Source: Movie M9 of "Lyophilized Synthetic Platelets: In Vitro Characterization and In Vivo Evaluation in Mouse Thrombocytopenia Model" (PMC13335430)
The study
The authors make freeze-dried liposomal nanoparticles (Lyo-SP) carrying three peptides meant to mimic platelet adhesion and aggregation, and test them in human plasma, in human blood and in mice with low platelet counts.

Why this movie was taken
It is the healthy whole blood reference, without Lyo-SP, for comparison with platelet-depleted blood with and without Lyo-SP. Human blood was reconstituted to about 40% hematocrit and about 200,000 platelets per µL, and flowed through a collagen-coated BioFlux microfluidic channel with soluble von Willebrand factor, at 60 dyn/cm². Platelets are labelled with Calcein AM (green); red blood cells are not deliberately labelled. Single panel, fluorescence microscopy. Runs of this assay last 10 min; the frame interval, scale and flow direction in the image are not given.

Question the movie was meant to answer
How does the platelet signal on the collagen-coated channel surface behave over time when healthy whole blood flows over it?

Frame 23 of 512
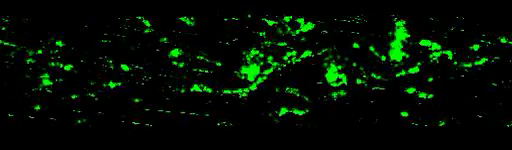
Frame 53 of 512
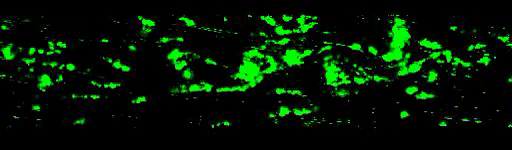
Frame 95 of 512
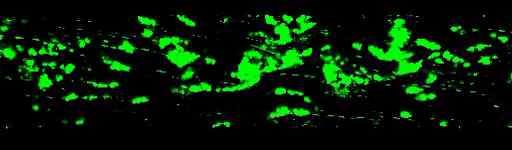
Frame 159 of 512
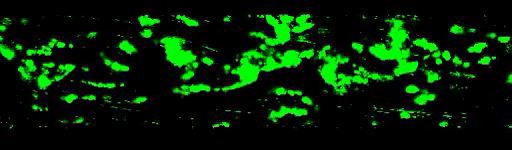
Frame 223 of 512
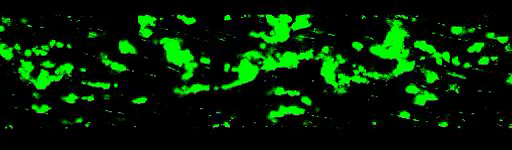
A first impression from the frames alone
Tilt of the dashed tracks may encode platelet speed, giving a hidden flow record. The channel edges run level, yet nearly all tracks tilt the same way, down toward the right, including tracks near the edges. Uniform sideways drift is not expected in a straight channel. A raster or rolling read-out would explain it: each dash is the same platelet caught on successive lines as it travels downstream, so slower platelets draw steeper tracks. By eye, many early tracks are shallow, several from about 248 to 379 are steeper and more continuous, and one short mark at 394, near the apparent flow failure, is steepest. If this holds, flow was already slowing before the drop near 385, and the tilt supports left-to-right flow. Real deflection around aggregates could account for some curved tracks.

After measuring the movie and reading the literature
Scan-line dashes reveal slowing platelets in healthy blood
Because the microscope paints each picture line by line, a passing platelet leaves a slanted row of dashes whose spacing gives its relative speed, and in the one healthy-blood movie that spacing falls about 2.3-fold before the moving signal drops, while it does not fall in the two platelet-depleted movies.

Healthy human blood flowing over collagen leaves slanted strings of green dashes, although the channel walls are level: 375 of 406 dash triplets step down to the right. The first reader proposed that line-by-line scanning causes the slant, which would then record platelet speed. The direct tests (scan metadata, reversed scan, beads, pressure log) could not be run. The geometry supports the idea.

If a platelet drifted sideways, dashes spaced farther apart would also drop farther. In the two full-resolution companion movies they do not: the median drop stays at one pixel row for spacings of 8-60 pixels in M11 and 16-60 in M10. One train steps 43, 44, 45, 46 at nearly equal 25-pixel spacing. Downward one-row trains outnumber mirrored ones about 9- to 18-fold. In M11 the channel rises to the right while trains fall. The Methods name a Leica Stellaris 5 confocal. The main movie fits less cleanly: its step is about 1.8 rows and rises slightly with spacing, far less than a real path requires. Plasma and particle movies had too few trains to test.

Read as a relative speedometer, the main movie slows: median travel per row falls from 8.8 pixels in frames 5-60 to 3.8 in 350-385. The trend holds with one value per frame (207 frames) and in all six thirds of height and length. It is absent from the 65 one-row triplets, and autocorrelation agrees at only some row lags. Neither thrombocytopenic movie slows, so this is one movie of three, one per condition. Moving signal drops near frames 385-395. Growing aggregates raising resistance in a pneumatically driven channel is the simplest cause, but it is inferred. A shift toward slower near-surface platelets or emboli remains possible.

Parts of the finding do not hold. Steep tracks also occur early, the median mark angle declines after frame 350, and the dim mark at 394 proves nothing. Long curved streaks at 350-351 cover too many rows for their width and probably include real deflection. Left-to-right flow assumes top-to-bottom scanning; independent checks were weak.

The passages read mention no slant, velocity or flow loss, and Fig. 5A-B shows only endpoints. The physics is that of line-scan blood velocimetry, and falling flow at constant pressure is known. What is left is a modest new case: this movie logs its own platelet speed, and the healthy example did not keep the flow history of the two runs shown beside it.

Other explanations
1) Real sideways flow or deflection as the general cause. For: some tracks curve; small dy-dx dependence in M9. Against: one-row step independent of spacing in M10 and M11, same sign in every M9 band, opposite to M11 wall slope. Below 0.05 for the dashes; about 0.6 that it contributes to the long curved streaks.
2) Rotated field or tilted channel. Against: M9 walls level, M11 walls tilt the other way. Below 0.02.
3) Global-shutter camera with pulsed light. For: one Methods sentence on plasma runs says inverted fluorescence microscope. Against: equipment list gives the confocal for all BioFlux runs; fixed dy. Below 0.03.
4) M9 slowing is a sampling shift: more slow near-surface platelets, larger emboli or local wakes as aggregates grow, without loss of channel flow. For: depth unknown; 65 one-row triplets show no trend; M10 and M11 carry few aggregates, so their lack of slowing does not exclude this. Against: whole distribution falls, in all 6 thirds. About 0.3.
5) Detection cut-off or crowding. Against: lowering minimum spacing from 8 to 4 px kept the trend; autocorrelation agrees only in part. About 0.05.

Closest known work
Nearest opened: PMC6610068. In laser-scanning line scans, cell velocity is the inverse slope of its trace, from displacement between successive lines; scan direction and speed alter apparent size and speed. Same physics; it uses repeated lines at one place in vessels. 
PMC9022085 (opened): models angle-based blood velocity from line scans; same difference. 
PMC7596481 (opened): whole blood at constant pressure occludes as thrombi grow, flow falling by mass balance; stenosis chips, no scan read-out. 
PMC1955438 (abstract only): confocal laser-scanning velocimetry in zebrafish. PMC6053083 (abstract only): raster image correlation, diffusion rather than blood flow. 
Left as new: only the application, reading relative platelet speed from dash spacing in ordinary raster frames of a BioFlux whole-blood movie, and the 2.3-fold fall in this run. My nine searches match titles and abstracts only.

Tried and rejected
Principal-axis angles of elongated marks: contaminated by flicker around aggregates (M10 266 of 746 up; M11 912 of 1869 up, median -0.9 deg), so regular trains were used. Whole-image autocorrelation asymmetry: right-leaning in M9 until 380, but left-leaning in M9 after 400 and in M11 beyond the first rows, so only supporting. Aggregate growth side: right bias early in M9 and M10, reversing late; right throughout in M11; frame-to-frame shifts near zero. A check returned nothing. Doubled rows in M9: dash parity 235 to 200, unsettled. Absolute speed: not reported, line rate and pixel size not given.

